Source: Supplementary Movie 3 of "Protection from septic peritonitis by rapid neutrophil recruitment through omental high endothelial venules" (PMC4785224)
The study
The authors induce acute peritonitis in mice and examine neutrophil recruitment in the greater omentum, a fatty abdominal organ containing immune cell clusters called milky spots. Milky spots contain high endothelial venules (HEVs), specialized postcapillary venules known for lymphocyte trafficking.

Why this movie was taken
It is part of the basic description of neutrophils and milky spot vessels in TNFα inflammation. Intravital spinning disc microscopy of the exteriorized omentum of an anaesthetised LysM-eGFP mouse given TNFα i.p. for 60 min. Green: eGFP, bright in neutrophils; milky spot macrophages are GFP-low and can give a dim background. Red: low-dose labelled MECA-79 antibody against PNAd, marking HEVs. Single panel, maximum intensity projection of a z-stack over time. The printed clock runs 00:00 to 29:00, apparently min:s, so about 30 s per frame over 59 frames; zero is presumably the start of recording. Scale bar 40 µm.

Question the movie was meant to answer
Where are the GFP-bright cells relative to the MECA-79-labelled vessels, and how do they behave over time?

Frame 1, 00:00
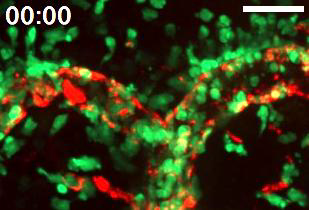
This is a milky spot in the omentum, where postcapillary venules of the HEV type run through fat rich in macrophages and lymphocytes. HEV endothelium displays PNAd, sulfated sugars that capture L-selectin-bearing lymphocytes from flowing blood. Neutrophils also carry L-selectin, so PNAd could in principle catch them too. TNFα should also be activating the endothelium, raising selectins, integrin ligands and chemokines that help neutrophils roll, arrest and cross the wall. The movie asks how neutrophils behave around these vessels.

An hour after TNFα, recruitment is already well under way. MECA-79 outlines a branched venule whose two arms meet in a common trunk, with patchy labelling suggesting that PNAd or antibody access varies along the endothelium. GFP-bright cells, most of them probably neutrophils, crowd the trunk and line the walls of the right arm, where rounder cells lie between the two labelled walls and are probably in the lumen. Others lie well outside, some elongated or tailed like the one just beyond the lower wall of that arm, a shape typical of crawling leukocytes. Dimmer cells may be resident macrophages or neutrophils out of focus. Because the projection collapses depth, overlap with MECA-79 cannot separate adhesion from crossing, and one frame cannot give direction.

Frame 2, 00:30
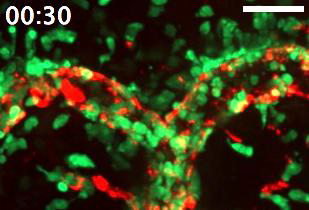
Neutrophils are being held against the venule wall while the population on it is still shifting. The largest change is in the left arm just before the junction, where bright, separate cells now form a chain along the lower MECA-79-labelled wall, in a stretch that was mostly empty 30 s ago. They could be new arrivals rolling or settling from blood, or members of the junction cluster spreading out. The nearest bright cells were roughly 15 µm away, rather far for 30 s of ordinary crawling, so delivery by flow seems likelier, but identities cannot be followed across this gap.

In the right arm, several rounded cells between the walls are close to their earlier positions. If blood is flowing here, they are arrested, probably by integrins binding endothelial ICAM-1. Outside, the paired rounded bodies beside the trunk are now one elongated shape, and other cells have changed outline with little displacement, consistent with amoeboid crawling. No wall crossing can be identified.

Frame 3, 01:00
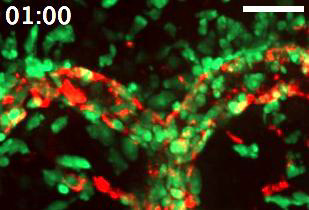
The venule wall seems to hold neutrophils with different strengths, and some contacts last less than a minute. The chain in the left arm has already thinned: two of its large bright cells are no longer where they were, leaving a smaller cell beside the MECA-79-labelled wall and a looser group nearer the junction. My earlier wording, that cells were being held there, was too strong; selectin-mediated rolling or brief arrest fits better, although short crawling or movement in depth could contribute. The large bright cell at the junction stays put, as expected of firm integrin adhesion. In the right arm, a cluster has brightened between the walls where a dim cell lay, while a bright cell farther along has left its place; whether they are the same cells is unclear.

Outside, the elongated cell below the left arm has pushed its far end about 7 µm away from the junction while its rear followed by about 2 µm, consistent with actin-driven crawling. The MECA-79 pattern barely shifted, so tissue drift does not explain this.

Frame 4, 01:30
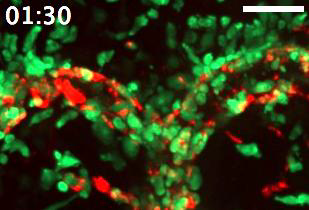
Outside the venule, neutrophils are crawling by remodelling their shape, and not all of them head away from it. The elongated cell below the left arm, whose far end advanced earlier, has now drawn in its junction-side end by about 7 µm and become a compact wedge. Front extension followed by rear retraction fits an actin-then-myosin cycle. A small bright body beside its front could be a lobe or a second cell. Nearer the wall, another cell has stretched and shifted roughly 5 µm toward the MECA-79-labelled endothelium, perhaps following perivascular cues.

On the venule, a bright oval cell now lies between the walls of the left arm, beside the smaller cell that has stayed; it may have arrived by flow or crawled from the junction cluster. The large junction cell I called firmly adherent now looks like several overlapping bodies, so that example is uncertain. The cluster at the lower wall of the right arm persists, a better candidate for arrest. No crossing is identifiable.

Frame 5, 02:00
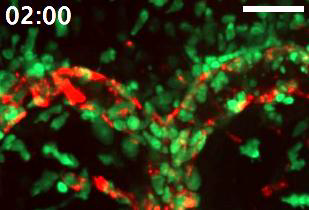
Outside the venule, a crawling neutrophil has begun another protrusion. The compact wedge below the left arm is now long again: its far end has advanced about 7 µm, while its junction-side end has barely moved. The small bright body at its front now joins it continuously, so it was probably a leading lobe rather than a second cell. Nearer the left arm's lower wall, what is probably the cell that had stretched toward the endothelium has pulled back about 6 µm and rounded, which weakens my suggestion of guidance toward the vessel; it may simply be probing.

On the venule, the bright cell between the left arm's walls has stayed and become rounder, consistent with arrest, and the right-arm cluster also persists. Farther along that arm, an oval cell has left its place. Two small bright bodies now sit at the outer edge of the lower wall, where one body lay 30 s ago. They could have emerged there, or come from the tailed cell, which drew up against the outer face of this wall by 01:00. Retention and turnover coexist. The bright mass above the left arm has shrunk to a round cell among dimmer ones, through dispersal, a depth shift or the lower overall signal in this frame. No crossing is identifiable.

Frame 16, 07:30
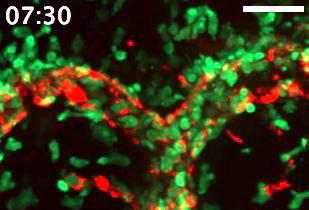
A neutrophil outside the venule has crawled back to it. From 02:00 the wedge turns and travels about 31 µm in 3.5 min, near 9 µm/min, toward the left end of the left arm. It slips lengthwise into a gap in the MECA-79-labelled lower wall from 05:00, and by 06:30 only a stub remains outside; afterwards GFP overlaps the neighbouring labelled patch. It may be re-entering the vessel wall, as neutrophils can in other venules (PMC4504024), or passing above or below it; the projection cannot decide.

At the outer edge of the right arm's lower wall, the two bright bodies become one elongated cell that stretches about 20 µm by 03:30 with its rear still at the wall, then pulls away by 04:00. This fits a front outrunning a sticky uropod, the cell's rear.

The venule stays crowded while cells turn over. The round cell between the left arm's walls is gone, and the right arm's lower-wall cluster has broken up; my arrest candidates held only for a while. Beside that cluster, a round body appears just outside the wall by 04:00 and has barely moved since. It could be emerging, but no passage was seen. Near the upper wall, a round cell in the apparent lumen has moved about 4 µm closer and become pointed, consistent with adhesion and polarization. The round cell beside the lower fragment has not moved.

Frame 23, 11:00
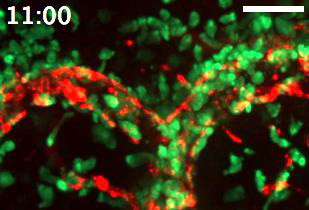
Some neutrophils now pull away from the venule while their rears lag. Below the left arm, a cell whose body was close to the lower wall at 07:30 has moved roughly 15-17 µm, about 5 µm/min, trailing a thin tail back toward that wall. Above the arm, a rounded cell is similarly drawn out toward the upper wall. Such tails suggest that the front advances faster than adhesions at the uropod, the rear of the cell, release. In other vessels this occurs late in wall crossing, but these cells could equally have been crawling outside, and no passage is visible.

Between the left arm's walls, another cell has crept about 7 µm along the lower wall toward the junction since 09:30, becoming elongated. This looks more like integrin-dependent crawling than rolling.

The small body outside the right arm's lower wall stayed put and now looks smaller, so it gives no support for outward emergence. The round cell beside the lower labelled fragment still has not moved.

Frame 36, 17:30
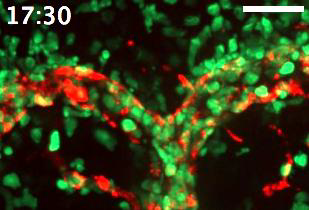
A neutrophil now appears to leave the left arm through a gap in its labelled lower wall. At 13:00 a very bright rounded cell overlaps the MECA-79-rich patch there, where none lay 30 s before, so blood flow probably delivered it. At 14:00 to 14:30 it straddles the wall, drawn out from about 10 to 15 µm, and by 15:00 it lies outside with its tapered rear at the gap. It then follows the route of the earlier tailed cell, covering about 15 µm between 16:00 and 17:30, near 10 µm/min.

This sequence fits diapedesis, the crossing of the endothelium. However, a faintly labelled strand joins the wall to the lower fragment along the same route, so the cell may instead be entering a small side vessel. The projection cannot decide between them, but a shared route is now well supported.

Inside the right arm, a bright cell absent at 11:00 keeps its centre within about 3 µm against the lower wall from 13:00 to 17:30 while its outline changes, consistent with integrin-mediated arrest. The trunk remains crowded, so retention continues alongside turnover. Right of the trunk, several cells in the tissue have gone although nearby labelled fragments remain visible, suggesting migration. The round cell beside the lower fragment still has not moved.

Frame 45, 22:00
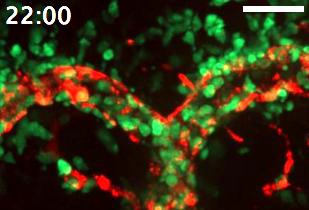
Neutrophils keep pausing on the venule while fresh ones replace them, and one may be pressing into the wall. The bright cell arrested at the right arm's lower wall starts to overlap MECA-79 at 18:30. By 19:00 only a small luminal piece and a bright body within the labelled band remain. A cell already lay at the outer edge there, so passage cannot be claimed. Another cell between the walls stays almost in place from 19:30 to 22:00 while turning from rounded to pointed, consistent with integrin-mediated adhesion and polarization. Farther along, a large bright cell appears only at 20:30, as expected of one merely passing. In the left arm, bright bodies build into a lobed cluster by 21:30, then separate toward the junction, so local gathering may be brief.

Rounded neutrophils line the outer edge of the right arm's upper labelled wall. In other venules, cells pause beneath the endothelium after crossing; that could apply here.

Below the left arm, the same very bright neutrophil approaches the lower fragment by 19:00, backs up about 11 µm by 20:30, stretches, then advances about 13 µm between 21:00 and 22:00 to reach it. Its smooth capsule shape and reversals along the faint labelled strand suggest confinement, perhaps in a small vessel. The rounded cell beside the fragment, still until now, dims after 19:30 and is faint by 22:00, so it has left, moved in depth or lost its GFP.

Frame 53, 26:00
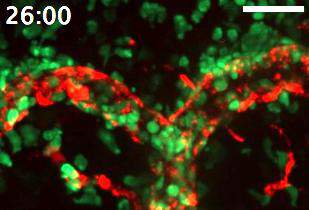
Another neutrophil now takes the route from the left arm to the lower labelled fragment, and that route looks increasingly like a small vessel. An elongated cell just beneath the arm's lower wall at 24:00 advances about 15 µm by 25:30, then joins a small cluster above the fragment. Its exit from the arm is not seen. Ahead of it, the bright cell that arrived by 22:00 shuttles about 4-9 µm back and forth. Around it MECA-79 signal has risen along the strand, falls where the cell sits and returns when it moves, as if the cell fills a narrow labelled tube. The rounded neighbour is no longer distinguishable by 23:00.

On the right arm's lower wall, a rounded neutrophil holds its place from 24:00 to 26:00, consistent with integrin-mediated arrest, while clusters elsewhere rearrange. GFP dims across the field, most strongly along this arm, at 23:30 to 24:00 and again at 25:30 to 26:00, and recovers within 30 s between, while MECA-79 holds steady. That is a change in GFP imaging, not mass departure and return, and it makes apparent cell numbers at 26:00 unreliable.

Above the arm, a dim body about 18 µm wide is probably a GFP-low macrophage, with neutrophils nearby.

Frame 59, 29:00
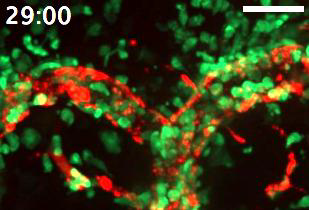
Neutrophils are accumulating against the inner face of the right arm's lower wall, perhaps by catching on one another as well as on endothelium. A few lie there at 27:00, several rounded ones at 28:00, and by 29:00 they form a touching row nearly 30 µm long. At 26:30, when GFP imaging was as bright as now, there was no such row, so a signal change alone does not explain it. In other inflamed venules, adherent neutrophils capture later arrivals through PSGL-1 and L-selectin; here that is a guess. In the left arm, the group near the junction has thinned, so retention remains local and temporary.

Above the right arm, neutrophils are again bright and often elongated, with no clear rise over 26:30. The body I suggested was a macrophage is no longer distinct, so it may have been overlapping neutrophils.

Between the left arm and the lower fragment, MECA-79 now fills a tube about 5 µm across, of capillary width, with a neutrophil of similar width at its upper end. The cells on this route are therefore probably in or along a small vessel. Other small labelled vessels have also brightened during the movie, so a gradual focus shift or antibody build-up may contribute. Whether the cell seen passing the left arm's wall at 13:00 to 15:00 entered tissue or this vessel remains unresolved.

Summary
In this milky spot, about an hour after TNFα, neutrophils (bright LysM-eGFP cells) occupy a branched venule whose endothelium displays PNAd, marked by MECA-79. Cytokine-activated endothelium normally captures neutrophils through selectins and holds them through integrins; here only the resulting behaviour is visible. The trunk and walls are already crowded at 00:00 and stay so to 29:00, while individuals turn over. A chain in the left arm appears by 00:30 and thins by 01:00, whereas some cells hold for minutes, including one at the right arm's lower wall from 13:00 to 18:00. Outside, neutrophils crawl by extending and retracting. One crawls about 31 µm back to the left arm and merges with its lower wall by 06:30. Another passes outward at that arm's lower wall between 13:00 and 15:00, then follows a faintly labelled strand to a small labelled vessel by 22:00; a further cell takes the same route from 24:00 to 25:30. By 29:00 a touching row lies inside the right arm's lower wall.

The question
The movie answers this partly. Location is fairly clear: neutrophils cluster in, on and immediately around MECA-79-labelled venules, with others scattered in the tissue (00:00, 07:30, 22:00, 29:00). Behaviour is mixed: brief contact (00:30–01:00), arrest lasting minutes (13:00–18:00), crawling along the wall (09:30–11:00) and crawling outside (01:30–05:00). The best candidate for exit is the bright cell that straddles the left arm's wall at 14:00–14:30 and is outside by 15:00. It may have crossed the endothelium or entered a side branch. The projection collapses depth, and 30 s intervals miss rolling and make most identities uncertain. Brief drops in GFP signal alone (23:30–24:00, 25:30–26:00) also make counts unreliable. In other work, after IL-1β, most omental neutrophil extravasation occurred through such venules (PMC11196655). Without an untreated omentum, an unlabelled-vessel comparison or PNAd blockade, this movie cannot show that TNFα caused the crowding or that PNAd holds the cells.

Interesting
First, successive neutrophils share a route from the left arm, where one shuttles between about 19:00 and 26:00. It follows a faint MECA-79 strand of capillary width, and the label drops where the cell sits and returns when it moves, so they are probably inside a small vessel; crawling alongside it is still possible. Confidence is high for the route, moderate for the vessel. Faster 3D imaging with flowing dextran and a pan-endothelial label would test this.

Second, MECA-79 signal rises in that tube, faintly from about 17:00 and strongly after 24:30. Other small labelled vessels brighten too, so gradual antibody build-up or a slow focus shift is likelier than perfusion restored in one branch alone. I am sure of the signal, not its cause; a second vessel label in full z-stacks would help.

Third, traffic at the labelled wall seems to run both ways: one cell merges with it from the tissue side (05:00–06:30), another passes outward (13:00–15:00). Reverse crossing is known in other venules (PMC4504024), but passing over or under the vessel would look the same. Confidence is moderate for the movements, low for true crossing; junction labelling in 3D would separate these.

